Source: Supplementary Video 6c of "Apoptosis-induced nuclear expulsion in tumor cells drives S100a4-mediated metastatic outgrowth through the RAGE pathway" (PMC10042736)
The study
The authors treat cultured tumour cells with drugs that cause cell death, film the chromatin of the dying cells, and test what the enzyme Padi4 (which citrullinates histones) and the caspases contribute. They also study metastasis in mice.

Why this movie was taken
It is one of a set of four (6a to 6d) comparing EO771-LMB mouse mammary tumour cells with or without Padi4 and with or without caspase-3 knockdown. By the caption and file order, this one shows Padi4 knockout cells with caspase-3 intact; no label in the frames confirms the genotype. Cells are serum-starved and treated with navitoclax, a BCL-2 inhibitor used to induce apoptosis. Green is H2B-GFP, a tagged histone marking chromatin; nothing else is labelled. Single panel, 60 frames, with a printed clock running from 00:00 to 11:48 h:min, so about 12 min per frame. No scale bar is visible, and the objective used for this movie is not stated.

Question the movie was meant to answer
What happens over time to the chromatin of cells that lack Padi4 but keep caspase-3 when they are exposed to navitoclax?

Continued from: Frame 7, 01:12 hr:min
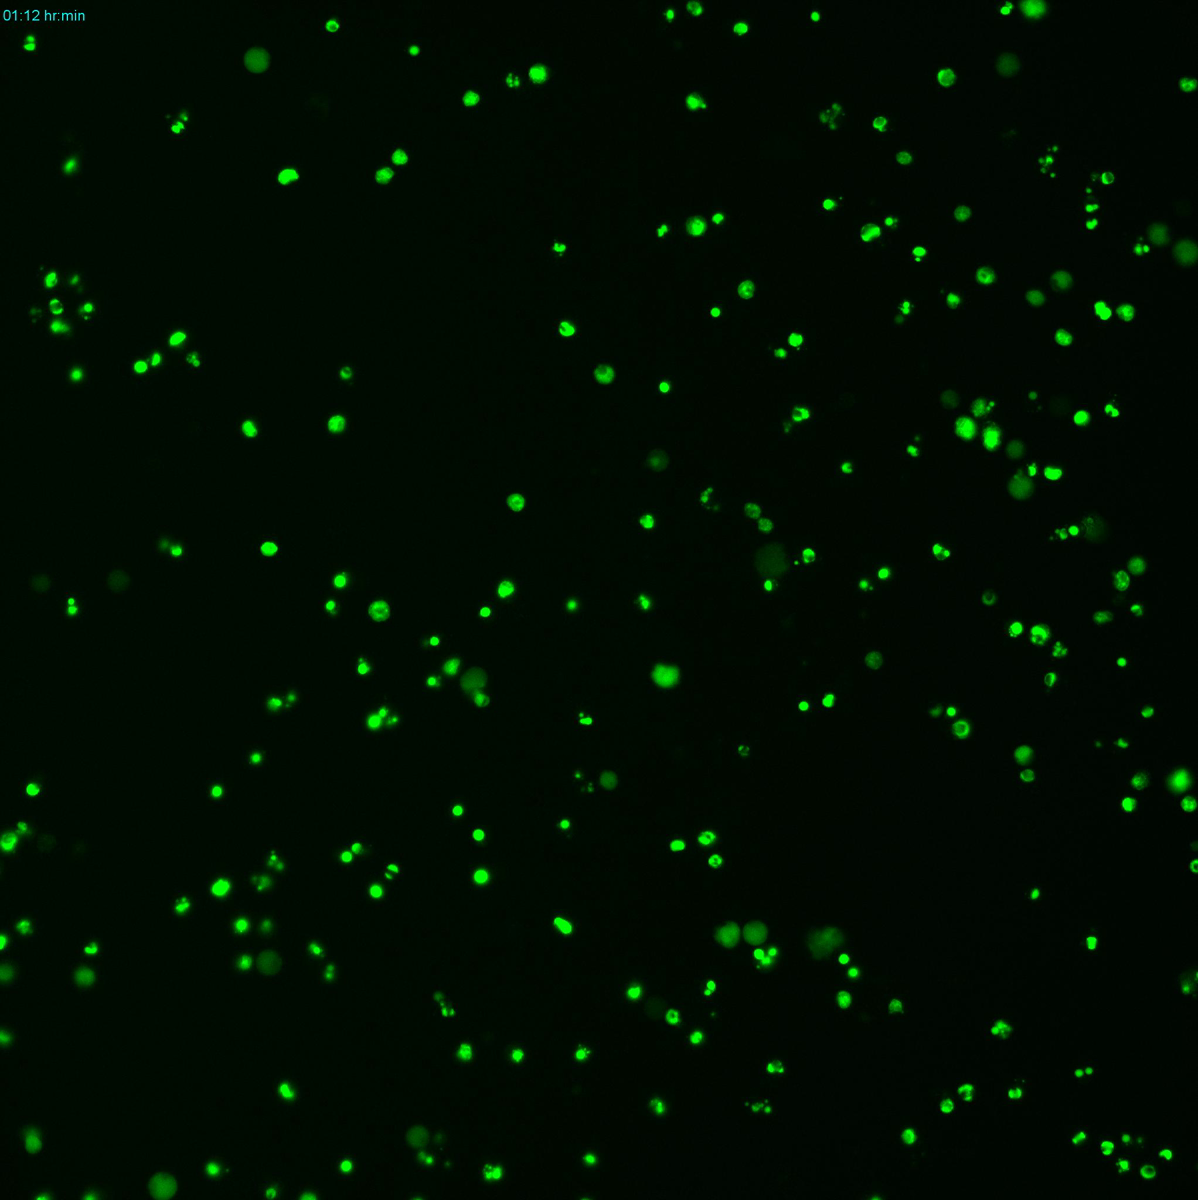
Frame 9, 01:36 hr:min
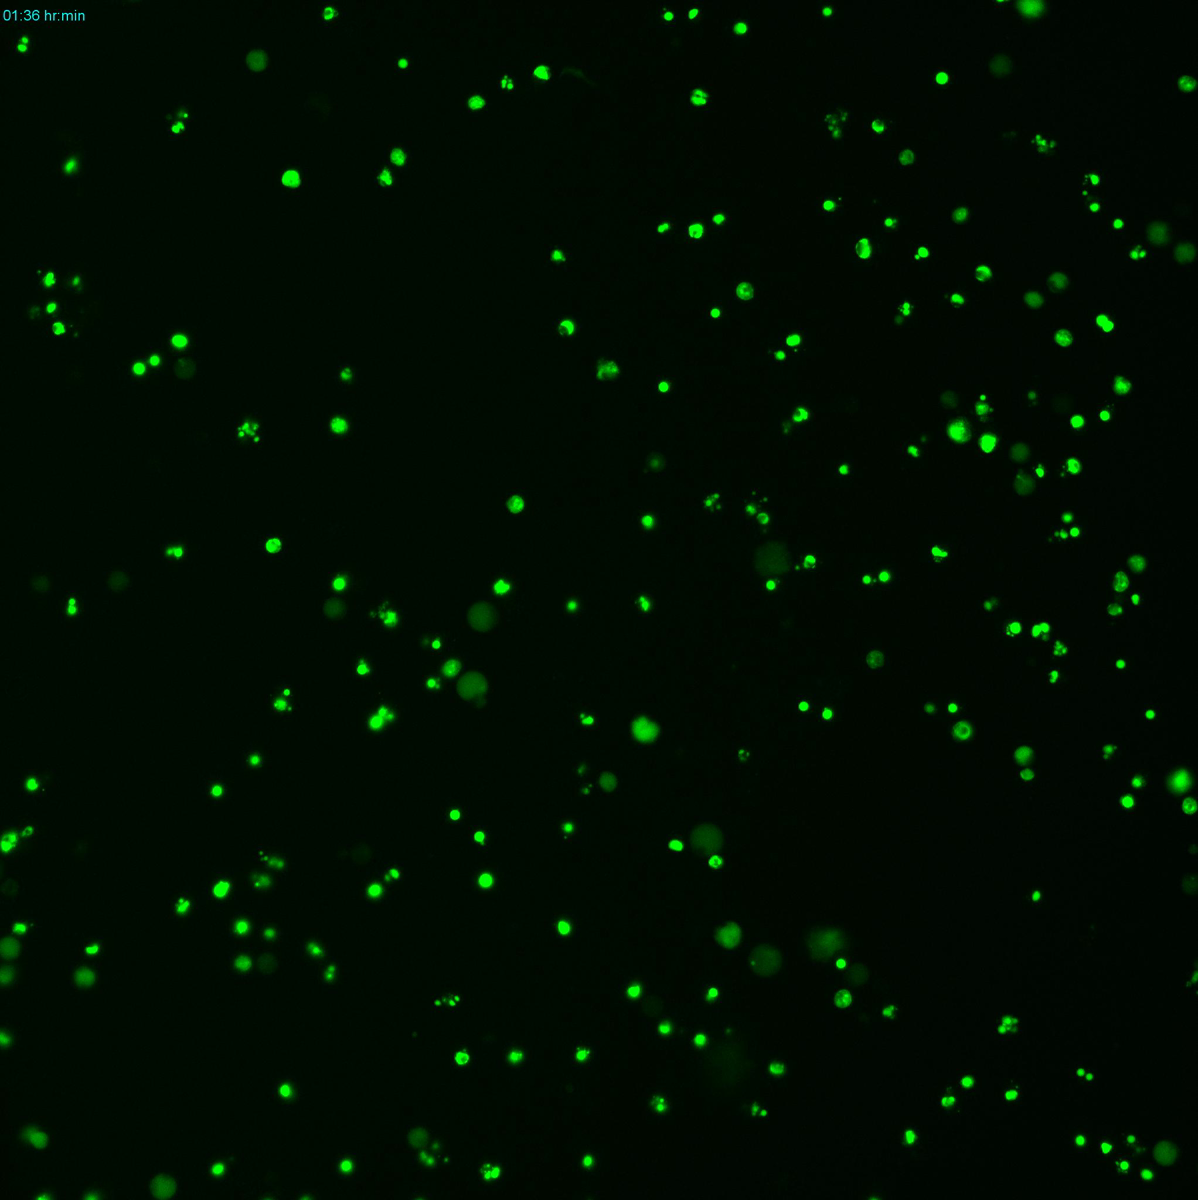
Chromatin dispersal continues as a late step that cells can enter from several apoptotic states. About ten more nuclei become wide, dim discs. Beside a bright pair on the left, a nucleus already in pieces becomes one smooth disc by 01:24, so its fragments seem to spread into a shared space, probably the cell body, rather than swelling separately. A small, bright, pyknotic-looking nucleus left of centre and a crescent at the lower right stay compact at 01:24 and are discs by 01:36, so tight condensation is not a fixed endpoint.

Older discs at the left and top hold their outline, suggesting that a remnant membrane or a chromatin gel retains H2B-GFP. A much wider, fainter cloud appears at the lower centre by 01:24 and has shifted as one body by two to three nuclear widths by 01:36, while the nuclei around it stay put. It is therefore more likely an out-of-focus floating cell than chromatin escaping a cell.

New cells keep entering apoptosis: mottled nuclei on the left and near the centre break into clusters, while others shrink to uniform bright bodies.

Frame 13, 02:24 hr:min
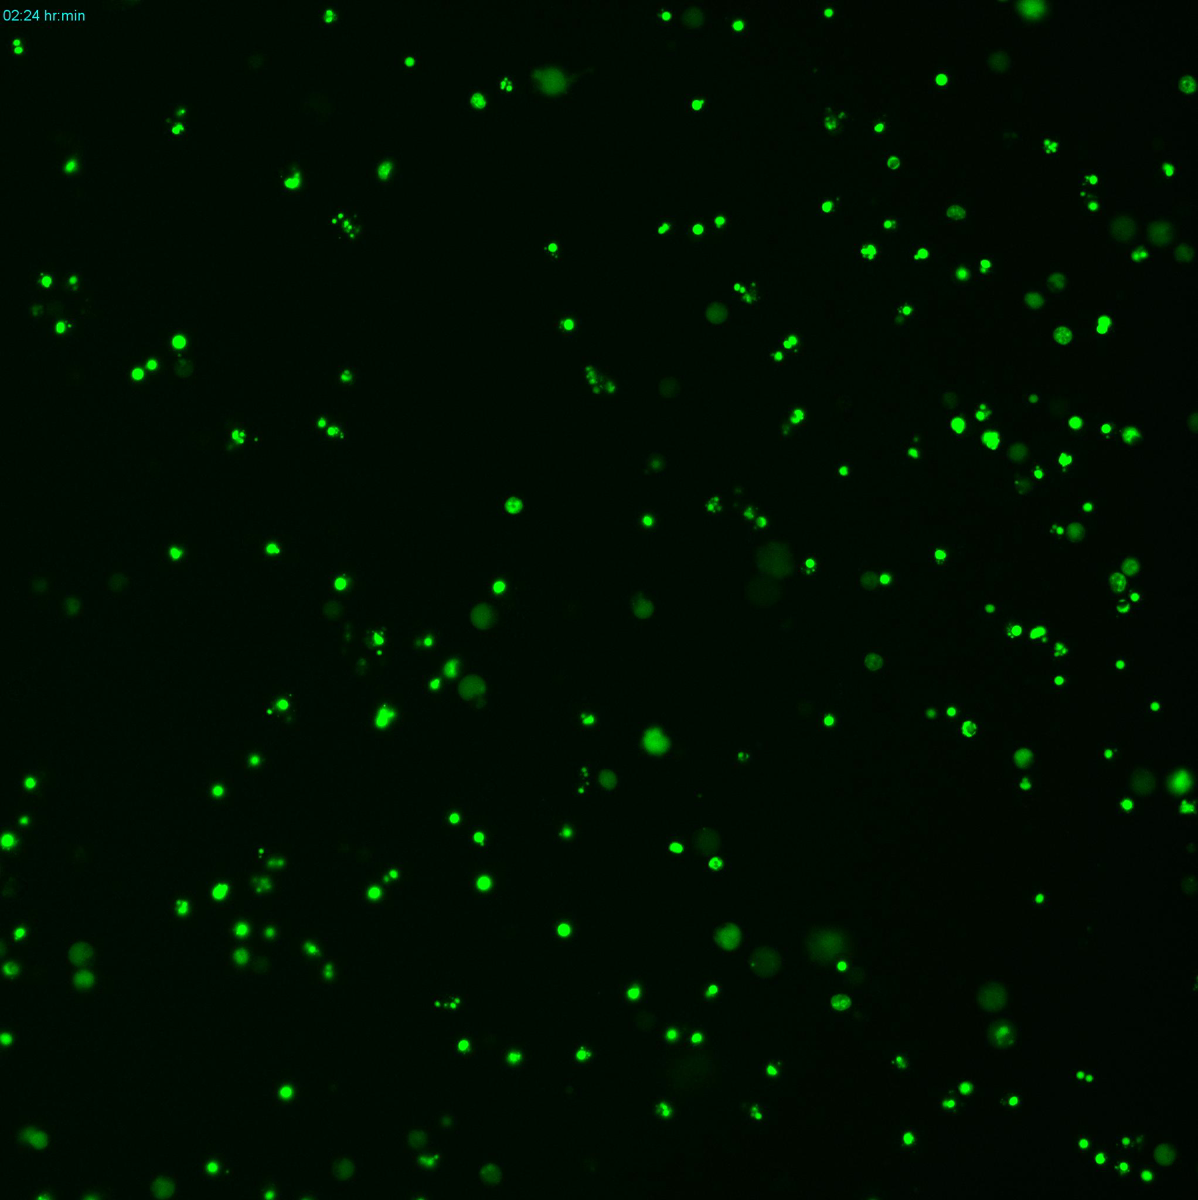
Chromatin dispersal keeps recruiting condensed nuclei, with about twenty more becoming wide, dim discs at different times, and it is probably set cell by cell. In two close pairs of small, bright bodies right of centre, one member disperses while its partner stays compact, arguing against a shared local trigger. A lobed nucleus near the centre becomes a disc by 02:00, and a cluster of pieces at the bottom becomes one by 01:48.

Retention then differs. One pair's disc forms by 02:00 and has almost vanished by 02:24, whereas older discs left of centre persist. Probably some remnants leak H2B-GFP or degraded chromatin faster than others, though drift out of focus could contribute. Near the top, a compact nucleus opens through an intermediate: at 02:12 a dense bar lies inside a broad, dim body, and by 02:24 that body is wide and more even. The thin tail it now carries is a faint strand that was already drifting beside it at 01:48, while the nucleus was still compact, so the tail is not its own chromatin spilling out.

Upstream apoptosis continues: a mottled nucleus above centre fragments by 02:12, and a large, ring-shaped nucleus at centre right contracts into a smaller, denser body. A few rings and mottled nuclei still remain, so death is unfinished.

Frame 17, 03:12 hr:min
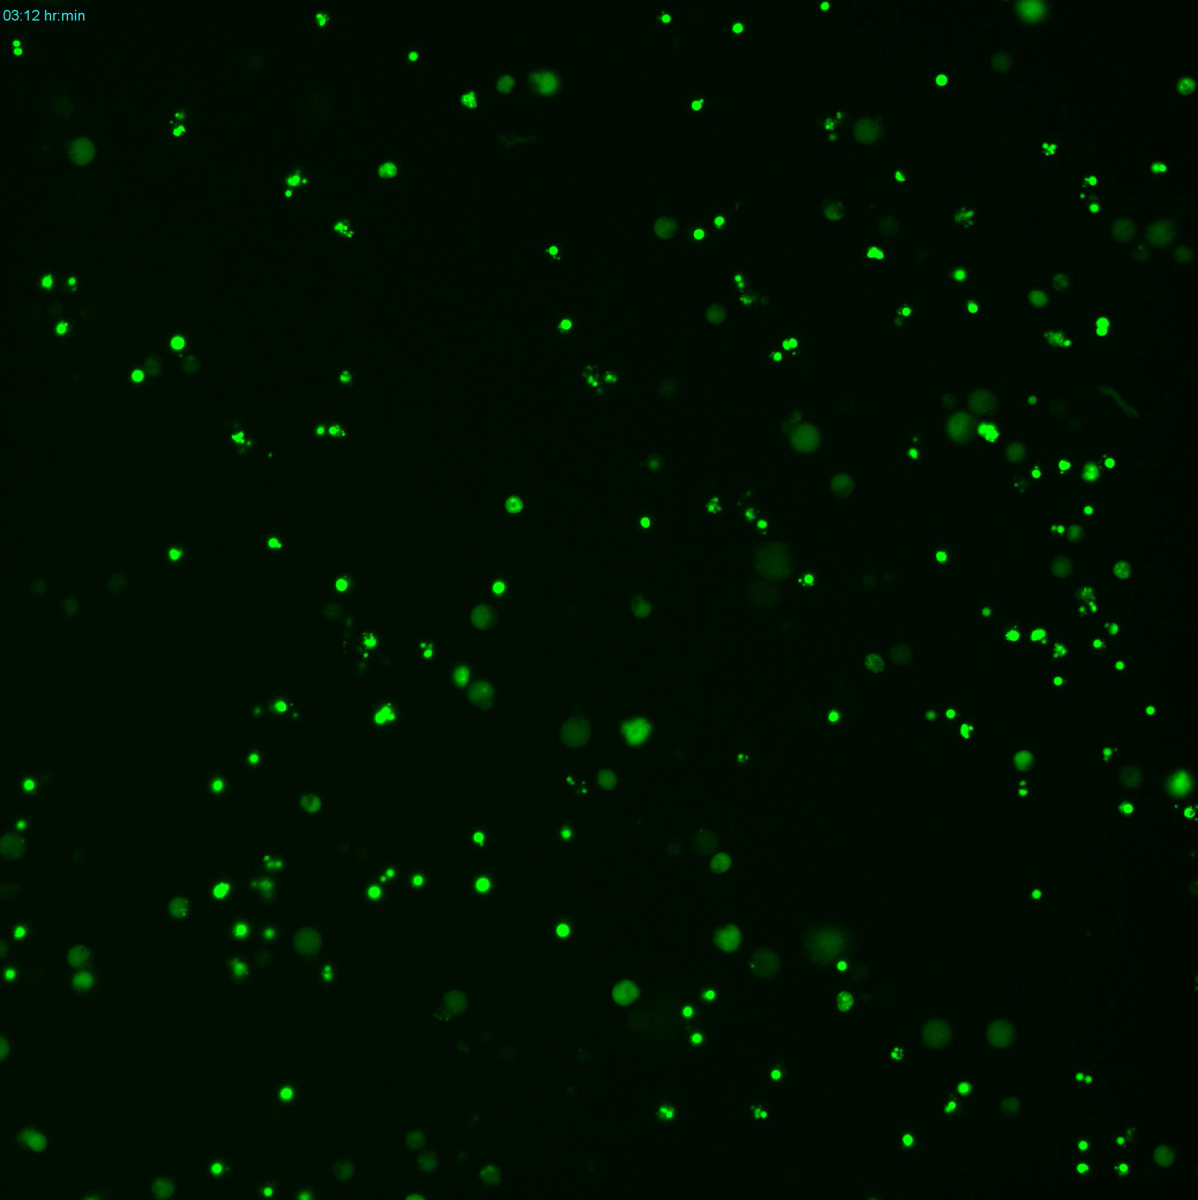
Chromatin dispersal remains the main change, with more than twenty further condensed or fragmented nuclei converting or fading, and two cells show an intermediate. Right of centre, a fragmented nucleus gains a diffuse halo by 02:48 while its pieces are still visible, and is an even disc by 03:00. At the lower right, bright pieces inside an already wide body blend into a uniform disc by 02:36 with almost no loss of total signal. Condensed pieces thus seem to dissolve into a shared swollen space, perhaps as ions and proteases enter through a failing membrane.

Timing and outcome stay individual. Right of the lower centre, two compact nuclei lie beside an older disc: one opens into a disc by 02:48 and keeps its signal, while the other loosens only by 03:00 and is a faint patch by 03:12.

Apoptosis also still starts afresh, as two mottled nuclei at the right fragment by 02:48.

The strand that touched the opened nucleus near the top detaches by 02:48 and drifts away, while the nucleus stays wide and bright, so the strand is loose material. A second faint strand at the right at 03:12 could be drawn-out chromatin or debris.

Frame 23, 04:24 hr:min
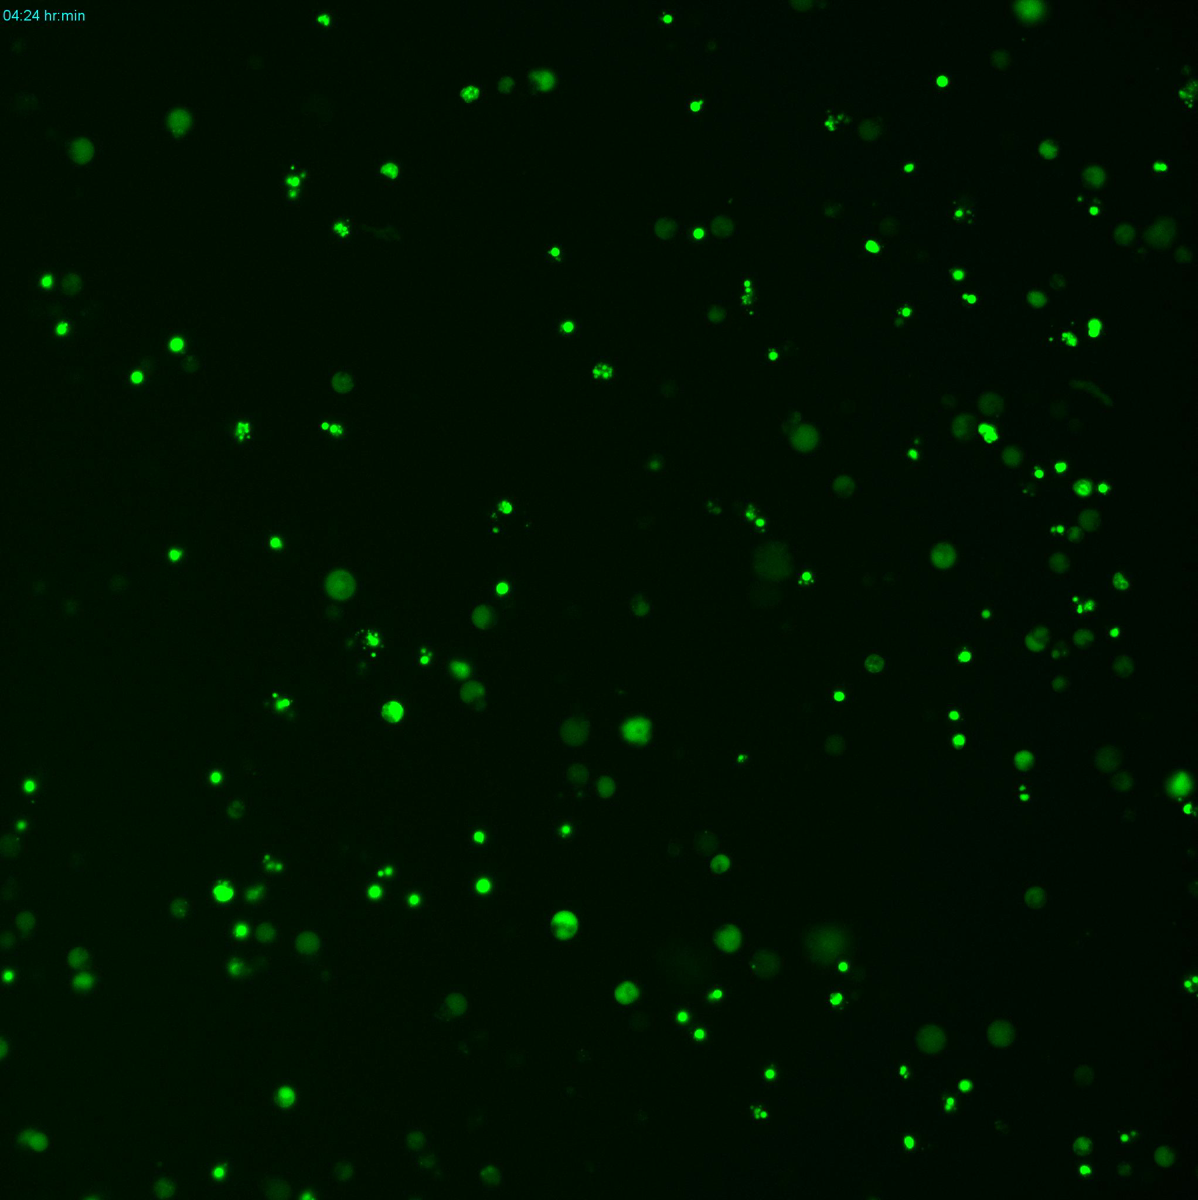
Chromatin dispersal is now depleting the condensed population: well over a dozen more compact or fragmented nuclei become wide discs. Fragment clusters near the upper left and upper right each resolve into one rounded disc, again suggesting that pieces merge within a shared envelope. Right of centre, a tight round nucleus stays compact through 04:00 and by 04:12 is a broad disc with internal gaps, which smooths by 04:24. At the right, one of a close pair disperses by 04:00 while its partner drifts off still compact.

Dispersal is not always completed within one frame. A lobed nucleus left of the lower centre and a compact one near the bottom left both widen by 03:48, yet keep dense chromatin beside dimmer material at 04:24. Swelling may thus outpace loosening of the most tightly packed DNA, although rotation could exaggerate this.

New fragmentation is now sparse; one mottled nucleus near the centre breaks up. The faint strand at the right persists and drifts, favouring loose material.

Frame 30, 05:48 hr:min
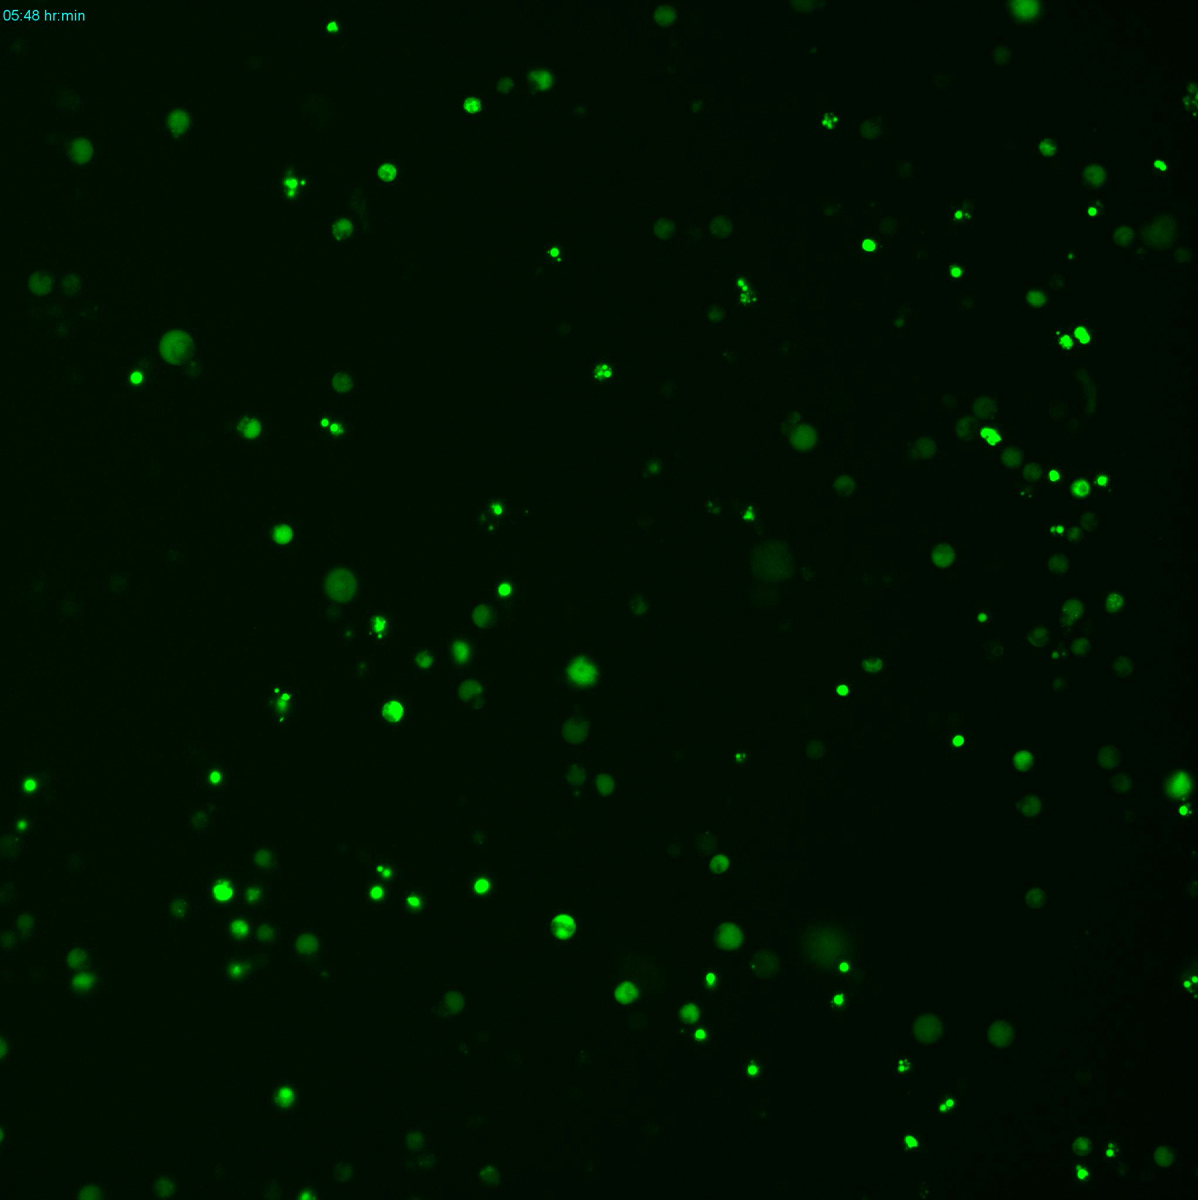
Chromatin dispersal continues to empty the compact pool, and it now ends in two ways. Some nuclei leave a durable disc: a bright nucleus at the upper left stays compact through 05:36 and is one of the widest discs by 05:48. Fragment clusters at the left, near the top and at the right also merge into rounded bodies, some still lumpy. Many small pyknotic nuclei instead disappear within a frame or two; several near the top and centre leave only a barely visible patch at the same place. That favours rapid dispersal and loss of H2B-GFP, perhaps because their DNA was cut more finely or the membrane failed more completely, although others without residue may have detached.

The two partly opened nuclei noted at 04:24 still hold dense chromatin beside dimmer material, so loosening can stall. I see no convincing new fragmentation of a mottled nucleus, suggesting that few cells still enter apoptosis. A large, blurred bright body near the centre drifts as a unit, probably a floating cell.

